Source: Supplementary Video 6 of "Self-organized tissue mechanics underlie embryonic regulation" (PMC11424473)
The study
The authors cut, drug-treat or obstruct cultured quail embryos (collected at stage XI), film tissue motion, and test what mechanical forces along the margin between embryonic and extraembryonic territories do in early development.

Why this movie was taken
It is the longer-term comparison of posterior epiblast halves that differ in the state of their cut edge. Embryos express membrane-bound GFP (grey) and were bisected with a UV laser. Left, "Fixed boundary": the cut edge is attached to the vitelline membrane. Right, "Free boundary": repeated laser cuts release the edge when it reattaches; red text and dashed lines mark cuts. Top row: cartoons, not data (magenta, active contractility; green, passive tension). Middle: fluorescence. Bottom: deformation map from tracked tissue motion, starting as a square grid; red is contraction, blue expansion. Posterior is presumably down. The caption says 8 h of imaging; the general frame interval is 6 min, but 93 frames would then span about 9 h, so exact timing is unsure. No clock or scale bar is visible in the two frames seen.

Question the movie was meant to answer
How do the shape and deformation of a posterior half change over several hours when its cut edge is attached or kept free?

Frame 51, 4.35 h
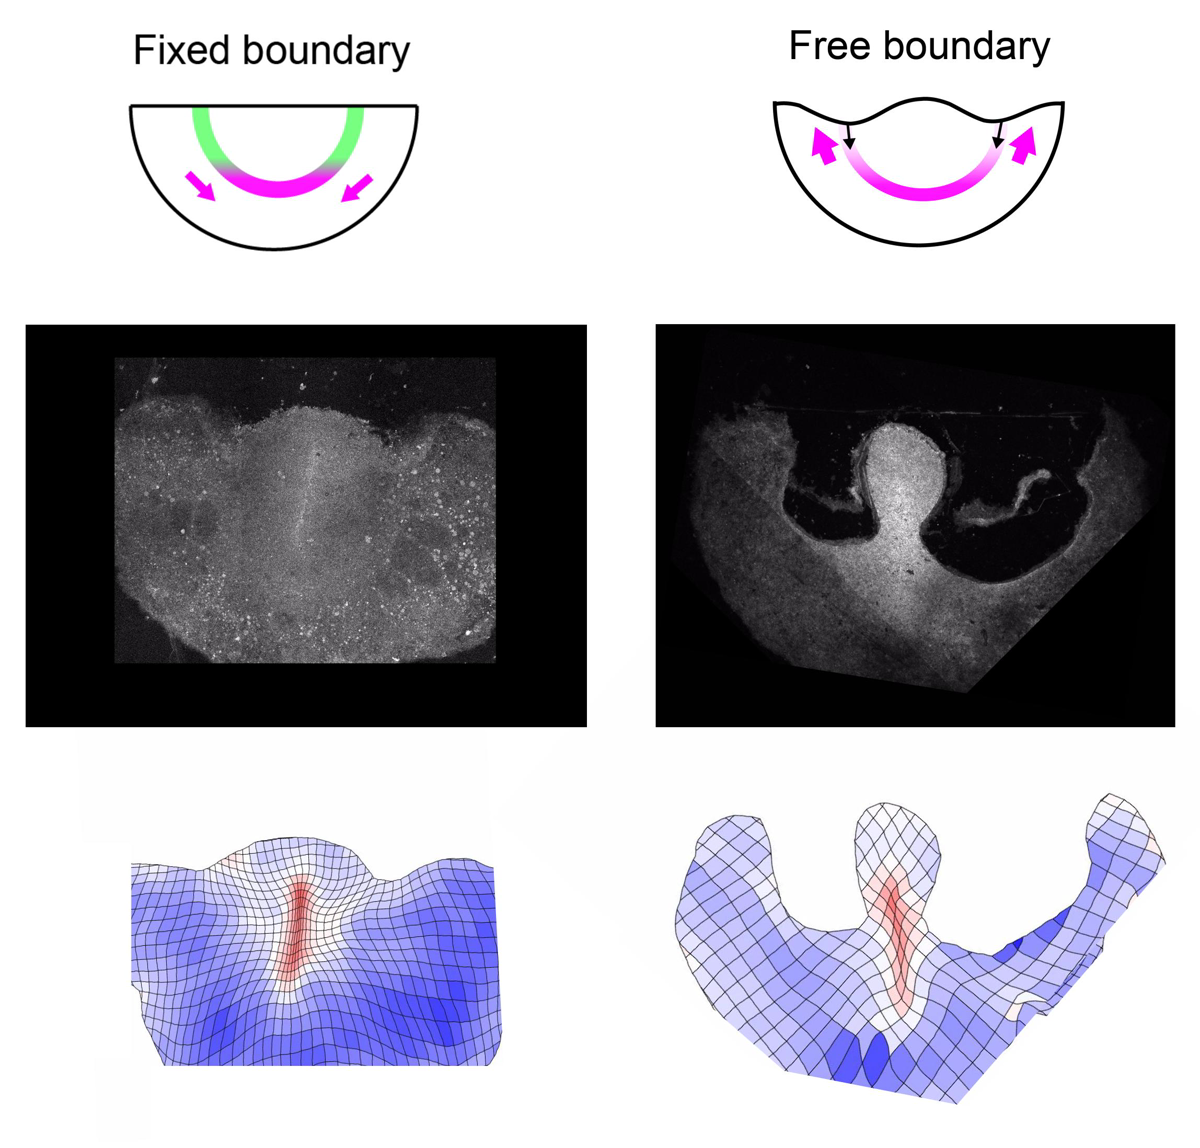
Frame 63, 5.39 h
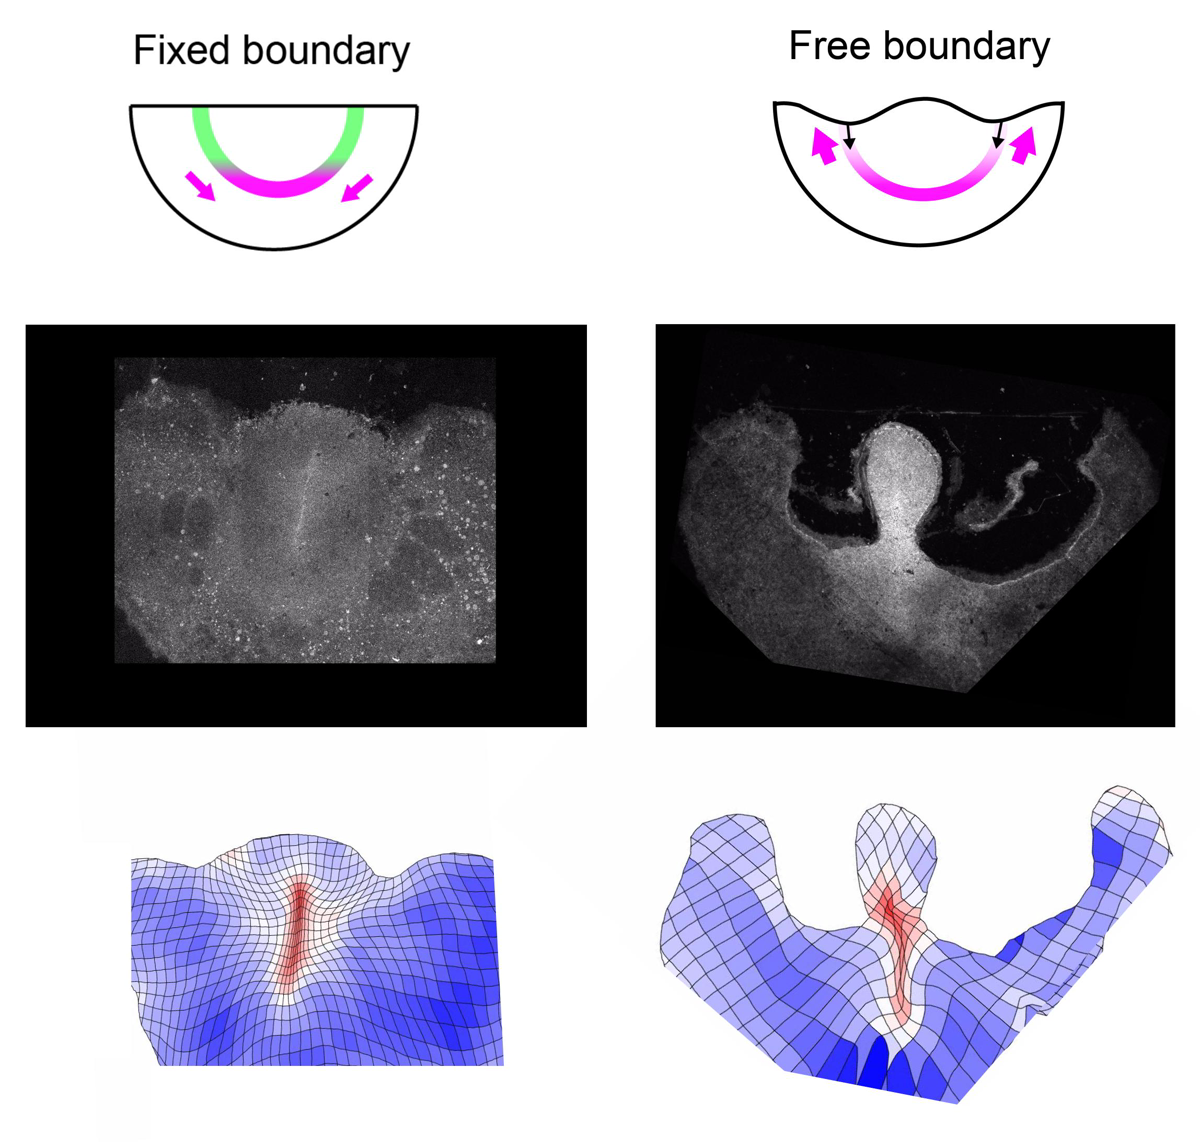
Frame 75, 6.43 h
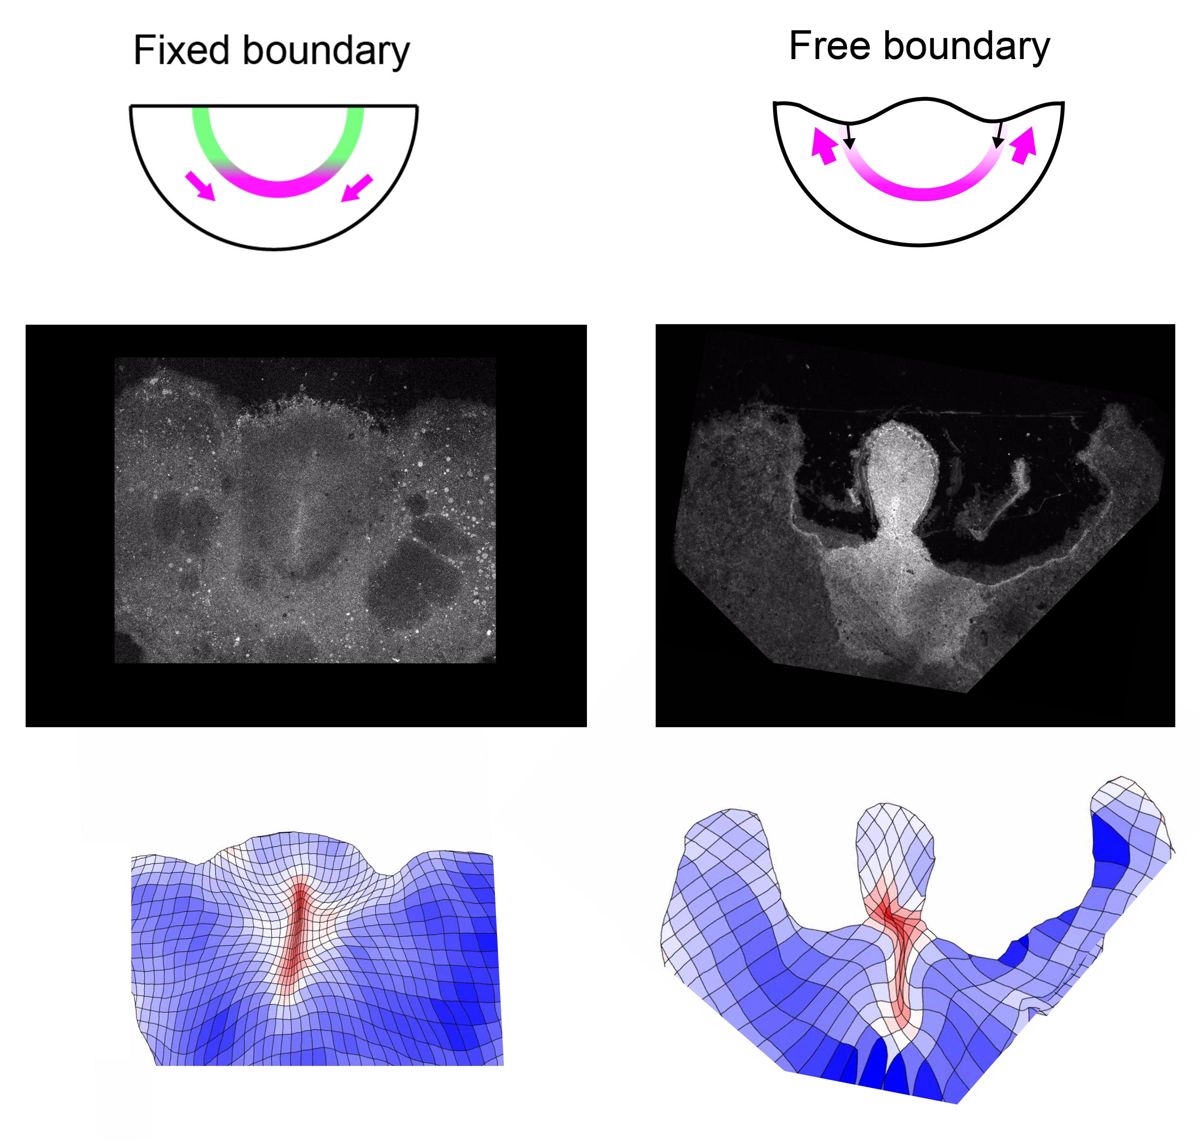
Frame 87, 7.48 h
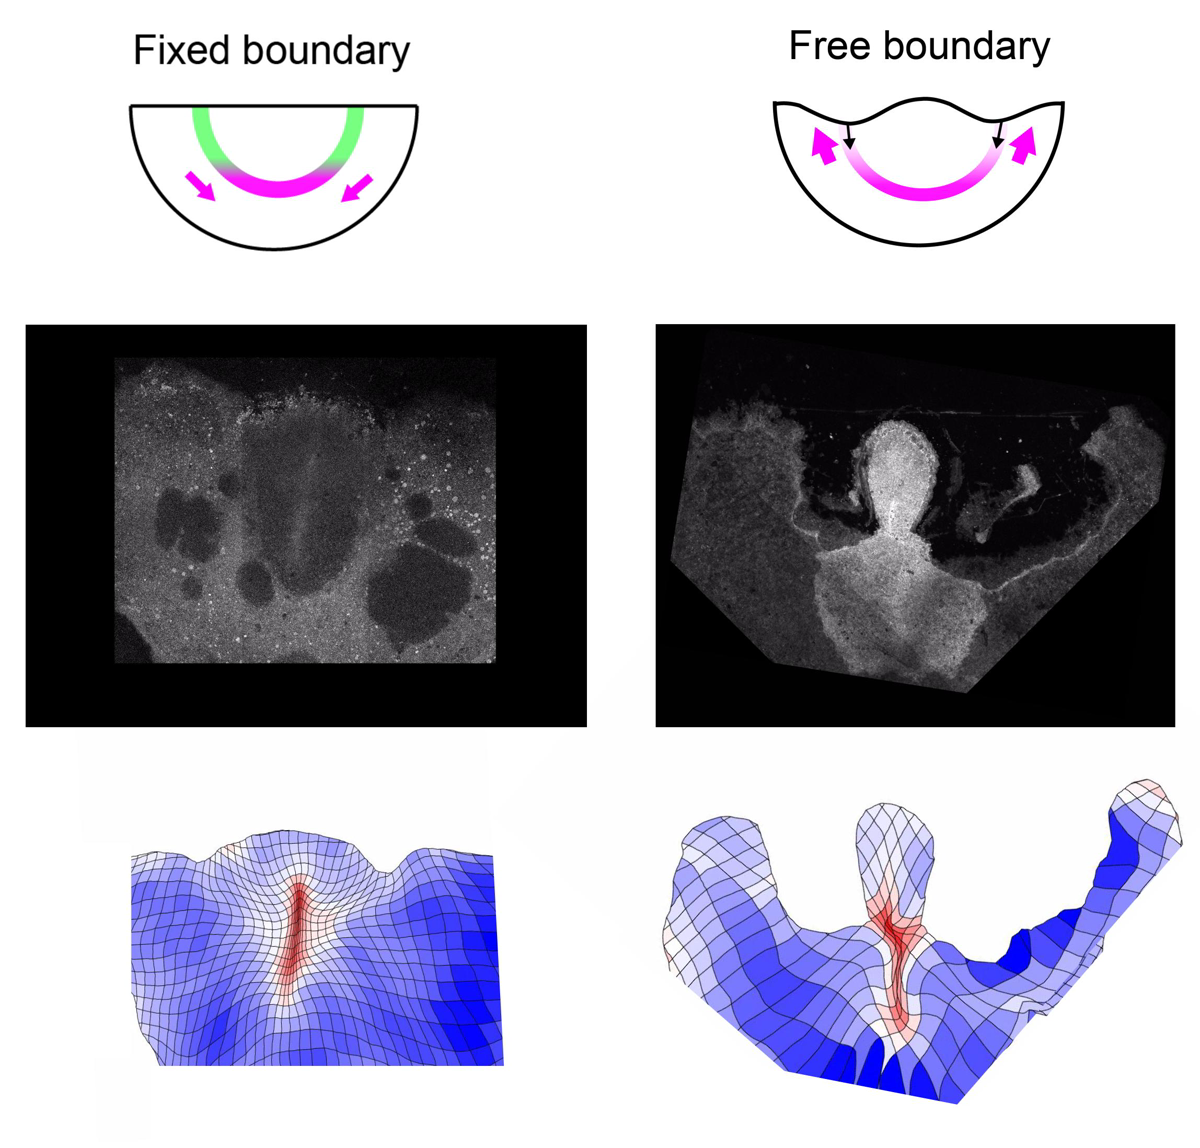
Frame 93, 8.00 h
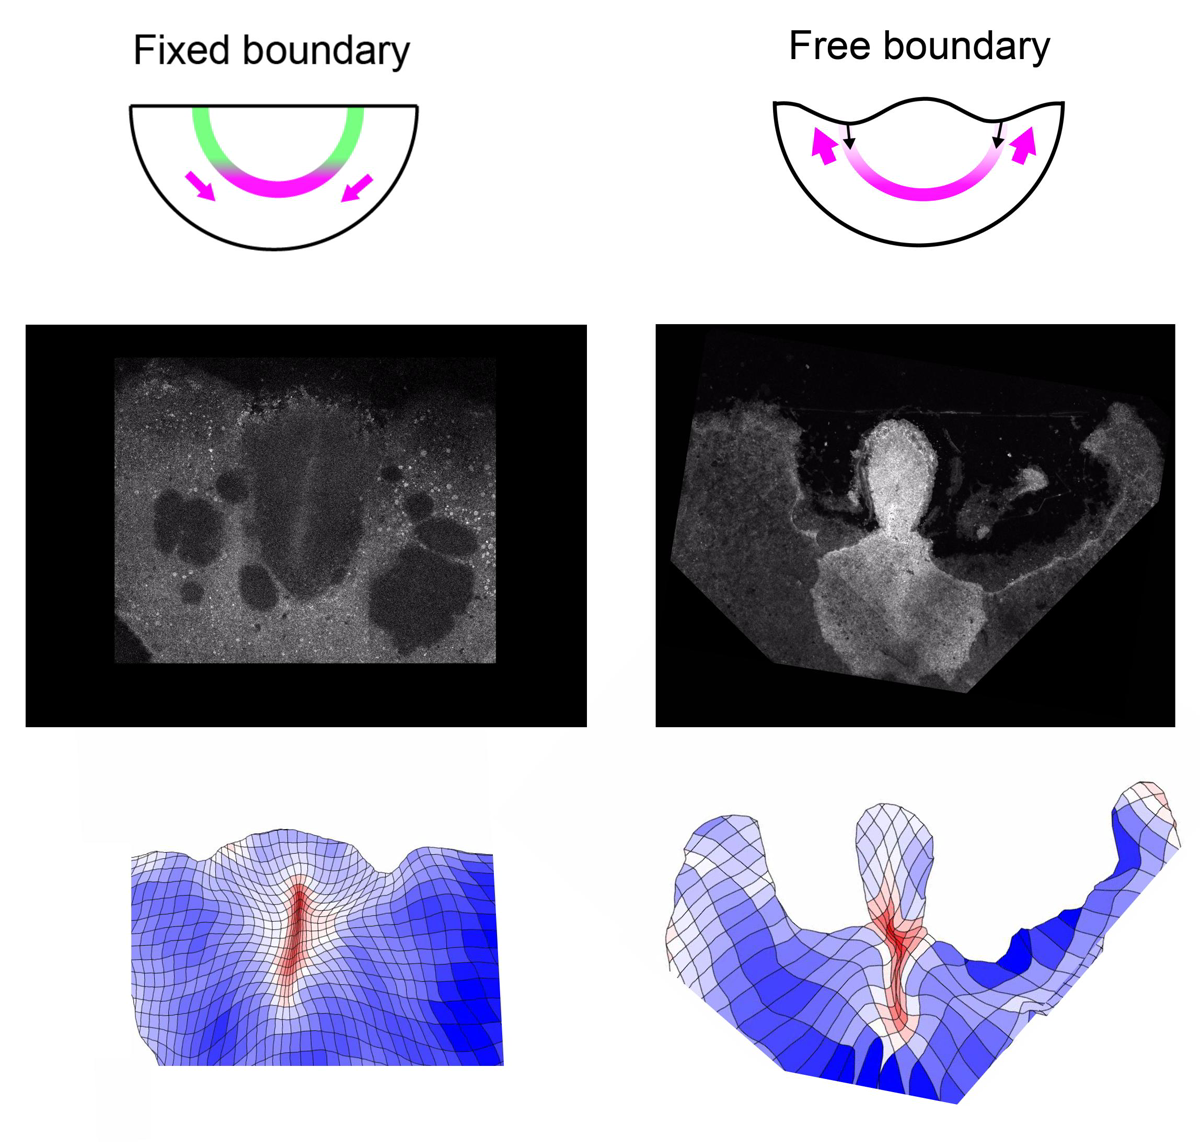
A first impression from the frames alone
A bright domain with a ragged border rounds out while the tracked surface is nearly still. Frames: by about 5.9 h the tissue behind the stalk is separated from dim flanks by a ragged border. Between about 6.4 and 8.0 h its outline goes from angular to rounded and its posterolateral corners fill out, while the deformation grid changes little. Inference: the border may move relative to the surface epithelium, as a deep layer would if ingressed mesendoderm or endoblast were spreading under the epiblast. Cells at the border may instead be changing height or state. A broad BRA/GDF1 patch at the dome base in the companion movie makes mesendoderm plausible. Focus, tile shading and the coarse restarted grid could mimic this.

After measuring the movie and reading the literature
Bright patch edge outruns the visible tissue texture
In one filmed half of a quail embryo kept free of its support, a bright patch with a ragged edge spreads from behind the forming streak faster than the visible tissue beside it, as an inner cell layer creeping beneath the surface might do, but which layer it is was not tested.

What is missing comes first: no section, late marker, resolved cell or second free half is available, so which layer this is cannot be settled here.

When a posterior half is kept from gripping the vitelline membrane, its margin contracts into the streak and the embryonic tissue bulges into a stalked dome. The paper's figure follows this to t0+9 h. The movie runs on: the second cut, 5 h in the figure, is at frame 33-34, so the last third probably covers about 10-14 h (inference, assuming even sampling).

In that stretch a bright territory with a toothed edge appears behind the stalk and rounds out. Its area grows 23% between frames 69 and 93 and the left border moves about 15-25 px at mid-height. Higher up, the right border hardly moves and the left turns back at the end. Signal nearly doubles in the left posterior corner while far flank and interior are stable, so focus or display scaling is unlikely.

The surface is not nearly still: flank texture drifts 9-22 px at many points. The border rides on that flow only in part. It moves 0.86 px per frame on the left against 0.33 for the texture ahead, and 0.56 against 0.20 on the right; it clearly outruns the texture in 9 of 10 row bands, and one right band co-moves. Synthetic images with a carried border return equal speeds, or 0.77 against 0.65 with fixed pattern added. That bias is real but smaller than the gap at the one level tested. Errors are understated because windows overlap.

A layer spreading under the epiblast would do this. Posterior streak cells form extraembryonic mesoderm that invades the area opaca, and BRA and GDF1 are broad at the dome base at 3 h. I put this at about 55%. A retreating deep yolky layer or spreading endoblast fits the speeds as well, and a wave of cell-state change is possible. The attached half has opposite contrast, so brightness does not simply report layers.

Overtaking was testable in none of four other movies. Video 7 looks similar, but its front advances in 3 of 5 columns and the surface moves too. The intact 8 h embryo lacks a ragged front.

I found no account of this front in what I read; Extended Data Fig. 5 was not opened. Mesoderm spreading is textbook. What is left as new is one front in one free-edge half. Sections and BRA, SOX17 and laminin stains at about 10 and 14 h would decide it.

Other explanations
1. A deep area opaca boundary (yolky endoderm or germ wall that dims the flanks, retreating or thinning, or spreading endoblast), about 25%. For: intact embryos are bright inside and dim outside; the near flank dims slightly. Against: a germ wall fixed to the epiblast should move with it. A retreating one, or endoblast, fits the speeds as well as mesoderm does.
2. Cells at the border changing height, density or state, so that a wave crosses the sheet, about 13%. For: the border need not move with cells. Against: a sharp toothed edge looks more like a layer rim (appearance only).
3. Focus, tile shading or display scaling, about 5%. For: visible seams and static specks; edge contrast grows. Against: seams stay fixed while the border crosses them; far flank and interior are stable.
4. Border carried with the surface and tracking biased low by fixed pattern, about 2%. For: fixed pattern lowers outside speed; right row 610 co-moves. Against: at the level tested the bias is about 0.10 px/frame, while the gap is about 0.5 on the left and 0.36 on the right.

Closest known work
Nearest, opened by passages: PMC11785533, a review. Extraembryonic mesoderm comes from the posterior streak, invades the area opaca between ectoderm and yolky endoderm, and its spread is locally autonomous with a migrating edge. Same: a sheet spreading from the posterior streak. Differs: intact chick, mostly later stages, no free-edge half.
PMC7511600 (opened by passages), a review: cells ingressing at the back of the streak form extraembryonic mesoderm and migrate outward. No front measured against the epiblast in the passages read.
PMC11424473 (source, opened): same embryo, front not described where I read.
PMC2435575 (search opening only): mesoderm leaving the chick streak at HH7-10. PMC4029171 (search opening only): chick ingression.
Left as new: only that such a front appears, and outruns the visible texture, in one free-edge posterior half.

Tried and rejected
Whole-window Lagrangian tracking mixed border and texture and was replaced by one-sided masks. First ROIs missed the tissue and were redrawn. The first synthetic control returned no output, so its stronger fixed pattern was never tested; a smaller run worked. Texture tracking in Video 7 was too noisy and partly at its search limit. Inside-domain speed is unreliable. Neither search on avian deep-layer spreading or free-edge halves found a direct match.

